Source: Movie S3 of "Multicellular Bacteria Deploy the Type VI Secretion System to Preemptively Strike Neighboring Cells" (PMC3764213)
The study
P. mirabilis cells elongate and swarm in groups over agar. Swarms of different isolates form a visible boundary, the Dienes line. The authors use mutants and live microscopy of opposing swarms to ask what underlies this, including any role of the type VI secretion system (T6SS), a contractile device that delivers proteins into neighbouring cells.

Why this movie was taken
It is the same-strain comparison for a movie pairing wild type with a mutant. Both swarms are wild-type HI4320. One expresses VipA::sfGFP (green), a T6SS sheath protein fusion induced by 10 mM L-arabinose in the agar; the other expresses dsRED (red), marking its cells. Filmed directly on swarm agar at the boundary between the swarms. Panels: merged colours (top left), brightfield (top right), green alone (bottom left), red alone (bottom right). 31 frames; printed clock 00:00 to 01:40, probably min:s (about 3.3 s per frame), but the unit is not stated. No scale given.

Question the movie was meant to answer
Where are the green and red cells relative to the boundary, and does this change over time?

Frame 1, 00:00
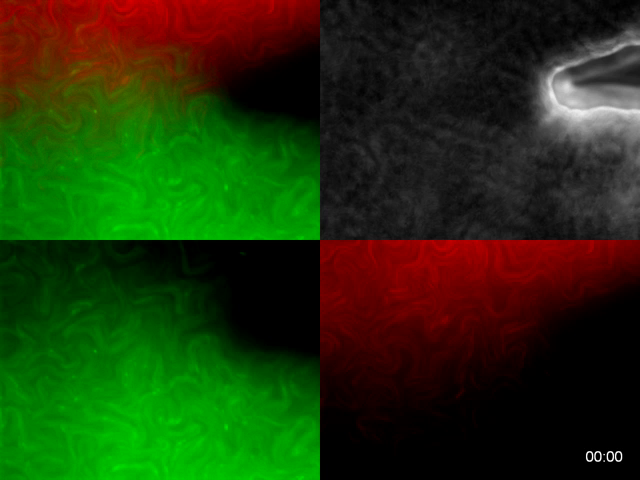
Two swarms of the same *P. mirabilis* strain, HI4320, are meeting on agar. Swarmer cells are elongated rods covered in flagella, and they advance as aligned rafts within a thin layer of fluid. The T6SS works by contact: a sheath containing VipA contracts and drives a tube carrying effector proteins into a neighbour. Sister cells normally carry the matching immunity proteins, so same-strain swarms are expected to merge without a Dienes line. The movie tests whether the two populations stay apart or mix. Because arabinose drives the VipA::sfGFP fusion, its overall brightness mainly marks one population, and does not measure firing.

The swarms are caught partway through merging. A wedge of uncovered agar, edged in brightfield by the two swarm fronts, still separates them on one side and narrows to a point where they touch. Beyond that point the cell layer is continuous, with no visible line. There dsRED-labelled strands thread into the VipA::sfGFP territory and fainter VipA::sfGFP strands reach the other way, so the populations already interlace over a broad zone, probably where contact came earlier. The curved strands are cells or rafts bending around one another. A few compact VipA spots could be sheaths or protein aggregates; this view cannot distinguish them.

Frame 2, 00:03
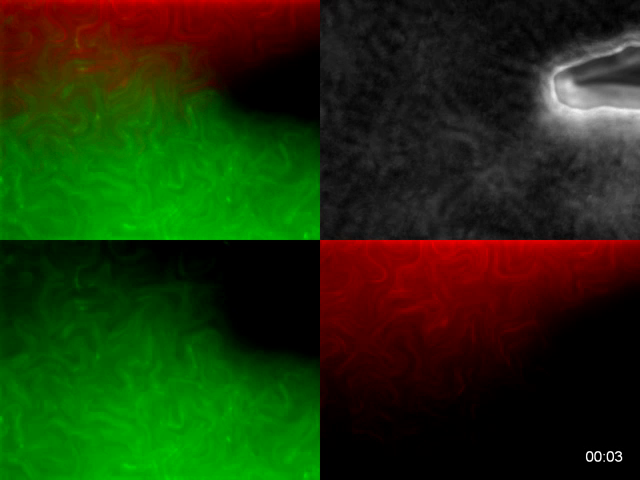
The cells in the merged layer are moving continually past one another, while the swarm fronts barely advance. Within one 3-unit clock step, most of the curved strands in the mixing zone bend and shift by up to about their own width, so the pattern is still recognisable but already altered. Flagella probably drive cells and rafts past one another through the shared fluid film. Cells running along a strand would leave its outline unchanged, so the true swimming speed is hidden. Deeper in the dsRED swarm, at least one looped strand keeps its place and bends only slightly, so either that raft is slower or cells are following one another around the same track.

A bright VipA::sfGFP strand now stands out well inside dsRED territory, and dsRED strands still thread the other way. The mixing zone has not visibly widened, and no line has formed through it. The uncovered wedge keeps its outline apart from a very slight shift at its tip, too small to call closure. Local motion with little net advance suggests that cells mostly circulate, and it gives both populations repeated contact with new neighbours.

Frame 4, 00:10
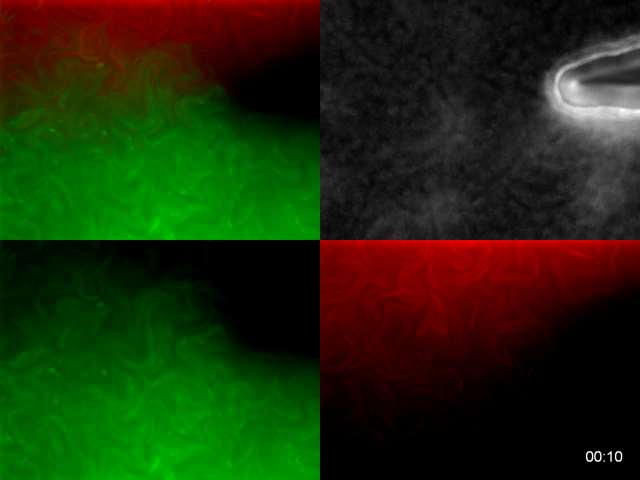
The merged cells keep stirring, and some now appear to move as groups. Within the mixing zone, VipA::sfGFP strands gather into two lobes pushing into dsRED territory, with a dsRED-rich patch between them. Separate cells wandering at random would give a finer-grained mixture, so rafts and eddies in the shared fluid are probably carrying neighbours together. The lobes could dissolve as quickly as they formed, and the zone as a whole has not clearly widened.

In the dsRED swarm, the looped strand kept its shape to 00:06 but is partly broken up by 00:10, next to a set of nested arcs. It was therefore a passing track or slow raft rather than a fixed structure; nested arcs suggest cells circling together.

The tip of the uncovered wedge rounds off and draws back slightly, and its edge smooths. Fluid and cells may be filling the narrow corner, helped by surface tension, but the shift remains small. There is still no line where the swarms meet.

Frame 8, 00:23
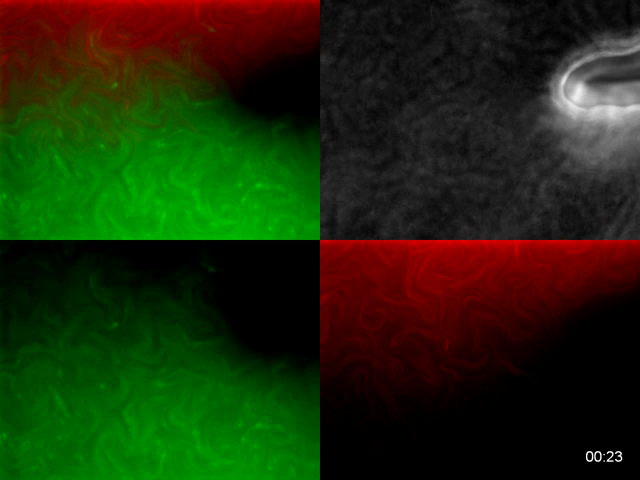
The two populations are still interpenetrating, and the rafts that carry them are short-lived. The rounded VipA::sfGFP lobe nearest the wedge lasts until about 00:16. By 00:23 it has frayed into finer strands interlaced with dsRED strands, as expected if eddies fold groups together and then shear them apart. A few bright bodies outlast this reshuffling. One compact VipA::sfGFP focus stays recognisable in the mixing zone while drifting toward its own side, and a short, bright dsRED rod appears in the zone by 00:16 and remains. They are probably bright cells, tiny rafts or, for VipA, a protein aggregate; such steady drift does not show T6SS firing.

A VipA::sfGFP strand that appears by 00:13 well inside dsRED territory is carried toward the wedge and becomes more compact by 00:23. It probably marks one cell or small raft moving with its neighbours; its persistence fits tolerance between sisters, though ten clock units is too short to test survival. In the dsRED swarm, the nested arcs shift and stretch into longer loops, so circulation there outlasts any one strand's shape.

The wedge tip keeps drawing back slowly, and its edge on the VipA::sfGFP side turns from smooth to scalloped while a bright brightfield haze spreads behind it. Cells and fluid are probably pushing unevenly into that edge and changing the film's slope, which alters how it refracts light. No line forms between the swarms.

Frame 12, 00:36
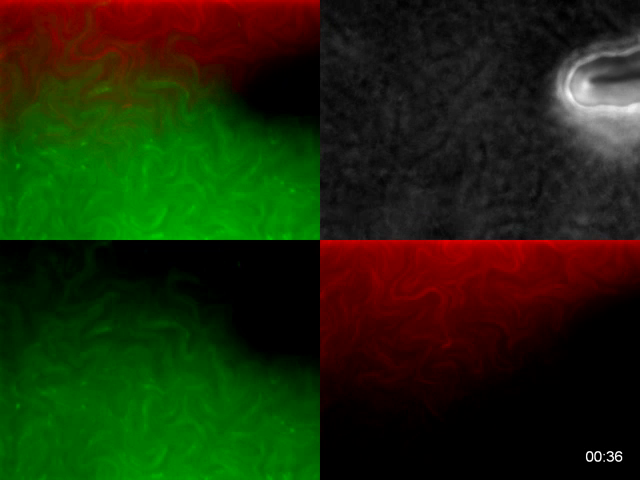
The sister populations keep remixing, with cells turning along short-lived tracks and no boundary forming. By 00:30 several VipA::sfGFP strands on the wedge side of the mixing zone run roughly parallel to the interface, and by 00:36 one has become a hook. A longer VipA::sfGFP strand reaches into dsRED territory farther from the wedge, while dsRED strands still run beneath it. The short, bright dsRED rod holds its place among VipA::sfGFP strands. Cells are probably sliding along neighbours and then being turned by the crowd, so exchange continues without one swarm clearly displacing the other.

The isolated VipA::sfGFP body keeps travelling through the dsRED swarm toward the wedge and dims to a compact speck by 00:36. Movement, tilting or loss of focus could explain that, and the whole VipA::sfGFP population has lost over a third of its signal since the start, probably by photobleaching, so it is not evidence of killing. In the dsRED swarm, the long loops break into sinuous strands by 00:30, showing that circulation there also reorganises.

The wedge tip draws back a little more and its scalloped edge smooths, while the brightfield haze behind it narrows by 00:36. Fluid is probably redistributing through the film as cells move.

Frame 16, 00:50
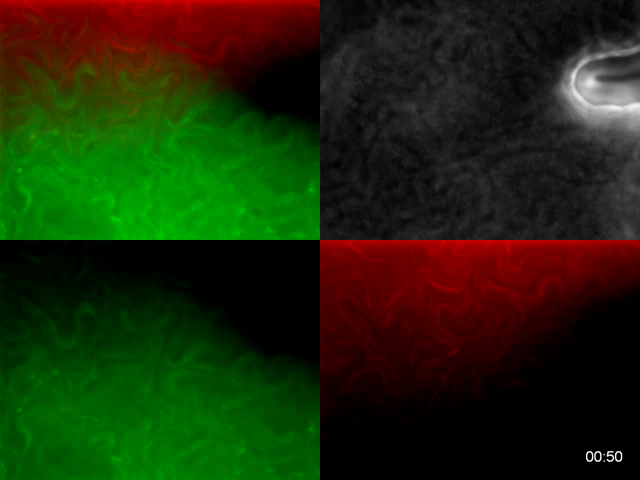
The sister swarms are still interpenetrating, but much of the cells' local order has turned. By 00:46 the VipA::sfGFP strands that lay roughly along the interface at 00:36 have been replaced by steeper bends and U-shaped loops, still laced with dsRED strands. Crowded, flexible swarmer cells probably buckle and turn as neighbours push. Not every patch turns over at that pace: a dsRED rope running along the mixing zone keeps its general course to 00:46, then sags into folds toward the VipA::sfGFP side by 00:50, so a raft or track can deform gradually rather than break up. The long VipA::sfGFP strand reaching deep into dsRED territory is no longer distinct; with strands rearranging this quickly, that says nothing about its survival.

Beside the wedge, VipA::sfGFP cells now form a row of short curved strands along their edge. They are probably deflected by the film boundary, which swimmers rarely cross alone. In the dsRED swarm, sinuous strands stretch and refold into new loops.

The wedge tip draws back slightly again, and the haze shrinks toward its rim, consistent with continuing redistribution of fluid. Still no Dienes line forms.

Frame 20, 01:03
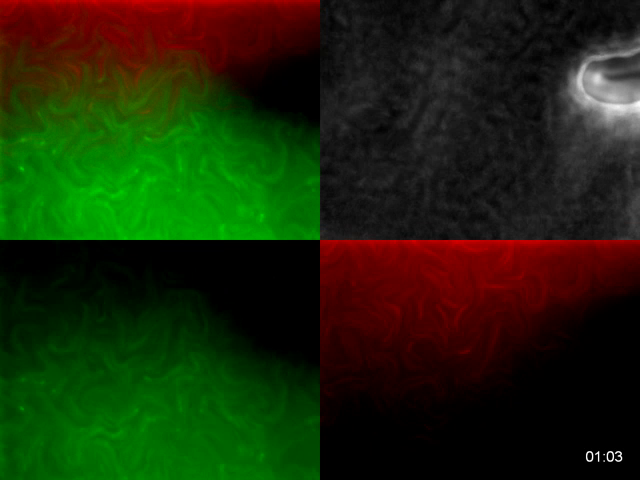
The sister cells keep penetrating each other's territory, again with groups forming and dispersing. Near the wedge, VipA::sfGFP cells send a steep strand toward the dsRED swarm by 00:56. By 01:00 a rounded lobe with a curved outer edge occupies that area, and it is still there at 01:03, laced with dsRED strands. A turning raft or eddy probably carries these cells together, as with the earlier lobes. Farther from the wedge, thin VipA::sfGFP strands now lie well inside dsRED territory, so the incursions recur at different places along the contact zone.

The row of curved VipA::sfGFP strands beside the wedge loses its regular pattern by 00:56, so any deflection there was brief. In the dsRED swarm, broad loops give way to shorter, more angular strands.

The wedge closes faster here than before: its tip draws back by about 3% of the field's width in this interval, nearly twice the retreat of the previous one. The haze on its VipA::sfGFP side spreads and becomes more diffuse, probably as cells and fluid fill the corner and reshape the film's slope. Still no Dienes line separates the populations.

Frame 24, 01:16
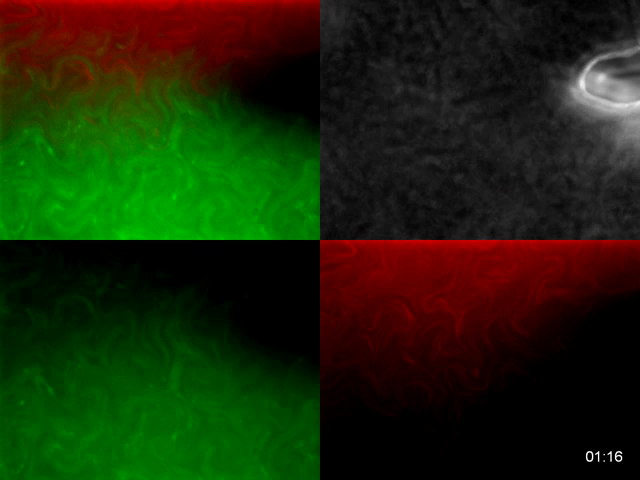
The two sister populations remain interlaced, and a dsRED body now moves deeper into VipA::sfGFP territory. The short, bright dsRED rod that had lingered in the mixing zone since 00:16 begins to travel steadily toward the VipA::sfGFP side between 01:06 and 01:16. It is probably a bright cell or tiny raft carried by neighbours, though an inert clump would be carried too. The rounded VipA::sfGFP lobe near the wedge loses its outline by 01:10 and has frayed into fine, wavy strands by 01:16, repeating the fate of the earlier lobe. Farther from the wedge, VipA::sfGFP arcs appear inside dsRED territory by 01:13 and are still there at 01:16, curving among dsRED strands.

In the mixing zone, dsRED strands meet in a three-armed junction that keeps its place through the interval. Well inside the dsRED swarm, a hooked track holds roughly its place and shape from 01:03 to 01:13, then breaks into smaller loops by 01:16. Cells probably followed one another around it. Local order therefore lasts very unequally from patch to patch.

The wedge tip barely moves but tapers from blunt to narrower, while the haze beside it contracts, probably as the fluid film relaxes. No Dienes line forms.

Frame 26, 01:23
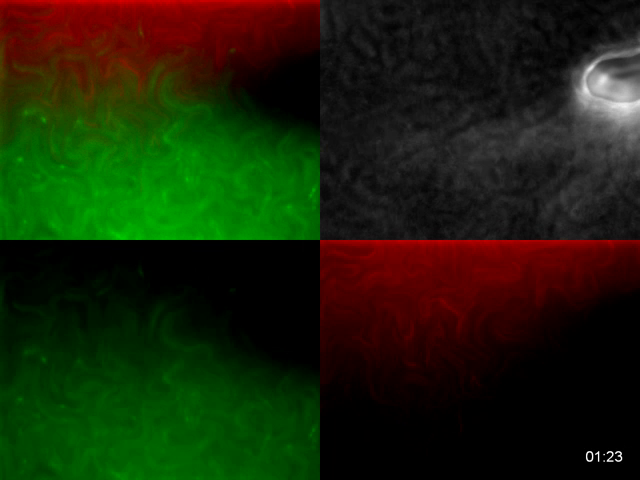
The sister populations are still exchanging cells, and new turning groups replace those that dispersed. Near the wedge, the fine, wavy VipA::sfGFP strands become a hooked bundle of nested curves by 01:23, pushing toward the dsRED swarm. Gathering after fraying suggests recurrent eddies rather than steady advance. Farther away, the VipA::sfGFP arc inside dsRED territory squares off by 01:20 and gives way to steeper strands, while short VipA::sfGFP pieces appear still deeper. The three-armed dsRED junction in the mixing zone keeps its place throughout, so a slow raft or repeatedly used track can persist while its neighbours rearrange.

Both labels dim abruptly between 01:20 and 01:23 while brightfield does not, so the thinner-looking overlap at 01:23 reflects exposure or display, not cells withdrawing.

In brightfield, the wedge tip draws back slightly, and haze spreads from it as a diffuse band across the VipA::sfGFP side. This is probably a change in film thickness or cell packing, not a Dienes line: it changes within a few clock units, and a faint dsRED strand reaches into it.

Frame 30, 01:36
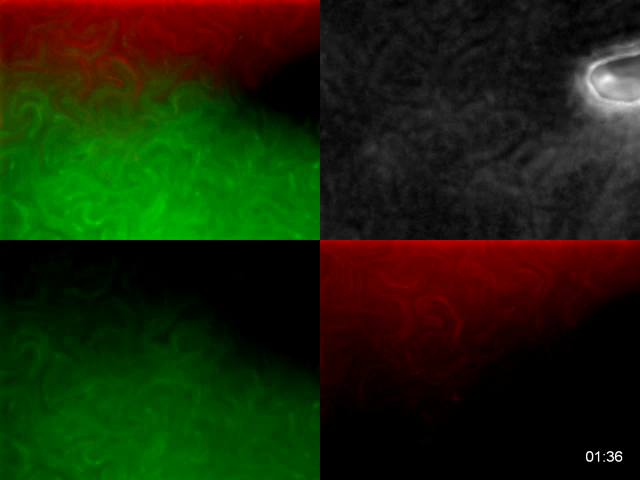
The sister populations are still interlaced and turning through each other, and dsRED cells coil around a track that was already there. In the mixing zone the three-armed dsRED junction loses its upper arm, and the remaining strand rounds into a nested loop by 01:33, which persists at 01:36 with VipA::sfGFP strands around it. Both populations therefore join turning groups, probably carried by the same eddies or by cells following one another. The VipA::sfGFP bundle near the wedge loses its hooked form by 01:33, while a new VipA::sfGFP hook forms farther away and thin strands still reach into dsRED territory.

The compact dsRED body that left the mixing zone after 01:06 keeps moving and by 01:36 lies deep on the VipA::sfGFP side, where almost no other dsRED signal remains. It shows dsRED-labelled material being carried across the interface rather than merely lying there.

The brightfield band spreads and breaks up by 01:33, and a short striated patch remains beside the wedge by 01:36. This supports a passing change in film thickness or cell packing over a Dienes line. The wedge tip draws back slightly again, but the mixing zone has not clearly shifted or widened.

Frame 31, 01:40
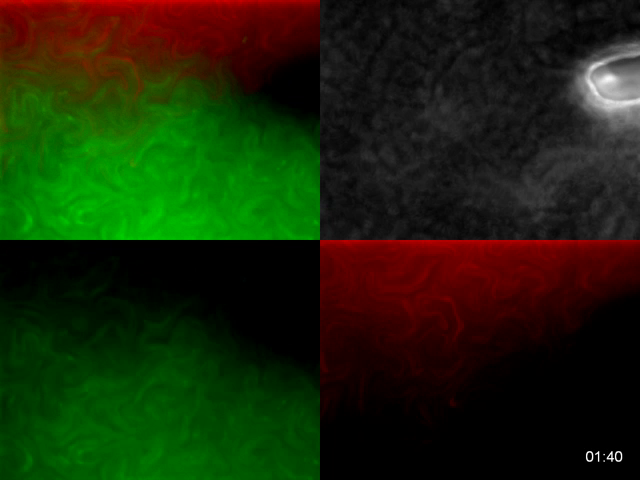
The sister populations end the movie as they began it, interlaced and still turning through each other. In this last step the dsRED loop in the mixing zone keeps its place but opens into a more angular bend, so that raft or track outlasts its neighbours. The VipA::sfGFP hook farther from the wedge breaks into short, steep strands, with a dsRED strand still running down among them. The compact dsRED body deep on the VipA::sfGFP side moves a little farther in the direction it was already going. It is therefore being carried with the moving layer, not fixed to the agar.

In brightfield, the striated patch beside the wedge gives way to diffuse haze, again a passing change, while the wedge tip barely moves.

Over 100 clock units, strands of both populations persist in the contact zone, and the zone neither sharpens nor clearly widens. That fits mutual tolerance between sisters, probably through shared immunity proteins, but it cannot prove it. The absence of a Dienes line says little at this age, because in other work a visible boundary between different strains appeared only many hours after contact (PMC6682164). The movie measures neither T6SS firing nor survival.

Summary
*P. mirabilis* swarmer cells are long, flexible, flagellated rods that move in rafts through a shared fluid film. The T6SS acts by contact, and sister cells normally carry the matching immunity proteins, so same-strain swarms should be able to mix. At 00:00 the two HI4320 swarms have already merged along most of their contact, with VipA::sfGFP and dsRED strands interlaced and only a wedge of apparently uncovered agar between them. Through 01:40 the cells keep turning past one another, with strands shifting by up to about their own width per clock step and no clear net drift. VipA::sfGFP groups gather into lobes (00:10, 01:03) and fray into fine strands (00:23, 01:16), and a dsRED loop gathers by 01:33 and opens by 01:40; eddies or cells following one another probably drive this. One short dsRED rod lingers in the mixing zone from 00:16, then travels deep into VipA::sfGFP territory after 01:06. The gap partly closes: its tip retreats by about 12% of the field's width and both rims move inward, probably as cells and fluid fill the corner. The mixing zone neither sharpens nor clearly widens; its thinner look after 01:20 follows an abrupt dimming of both labels.

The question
Each population dominates its own side, but they overlap across a broad contact zone in every frame, about a third of the field's width away from the wedge. dsRED strands lie within VipA::sfGFP territory and VipA::sfGFP strands within dsRED territory. Individual strands rearrange within a few clock units, but the overall arrangement hardly changes. The movie answers where the cells are clearly for this field and period: the sister swarms are interpenetrated and stay so. It answers only partly how they mix, because first contact precedes filming and most cells cannot be tracked. The absence of a Dienes line is weak evidence: elsewhere a visible boundary took many hours to form (PMC6682164), and the paired wild type–mutant movie shows none in brightfield within its 16 clock minutes, although its labels also interlace near the interface. In other work same-strain swarms merge and the line depends on lethal T6SS attack (PMC5714391). This movie fits that, but does not show whether T6SS fires or whether cells survive.

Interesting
1. The overlap is narrow beside the wedge and broad farther away, for example at 00:00 and 00:50. Distance from the closing tip probably records time since contact. The paired wild type–mutant movie supports this: filmed from first contact, its overlap widens over minutes, starting later near the closing tip. Local film thickness could still contribute. Filming a same-strain pair from first contact, and measuring overlap width against contact age, would show whether sisters mix faster or deeper.

2. Most strands rearrange within a few clock units, yet some structures last: a dsRED rope from about 00:33 to 00:50, a hooked track from 01:03 to 01:13, and a three-armed dsRED junction from about 01:06 to 01:30. The junction resembles the threefold alignment defects described in other bacterial swarms, where they last about a second (PMC11135144); that comparison is a guess. Cells may follow one another, or slow rafts may persist. Sparse labelling with faster imaging, plus tracer beads to measure fluid flow, would separate these.

3. Compact VipA::sfGFP bodies are not confined to that swarm's own territory. One drifts through the mixing zone from about 00:06 to 00:33, and another crosses dsRED territory toward the wedge from 00:13 to 00:36. They could be bright cells, aggregates or long-lived sheath clusters; confidence is low. High-resolution imaging for extension and contraction, with a T6SS assembly mutant as control, would test this.

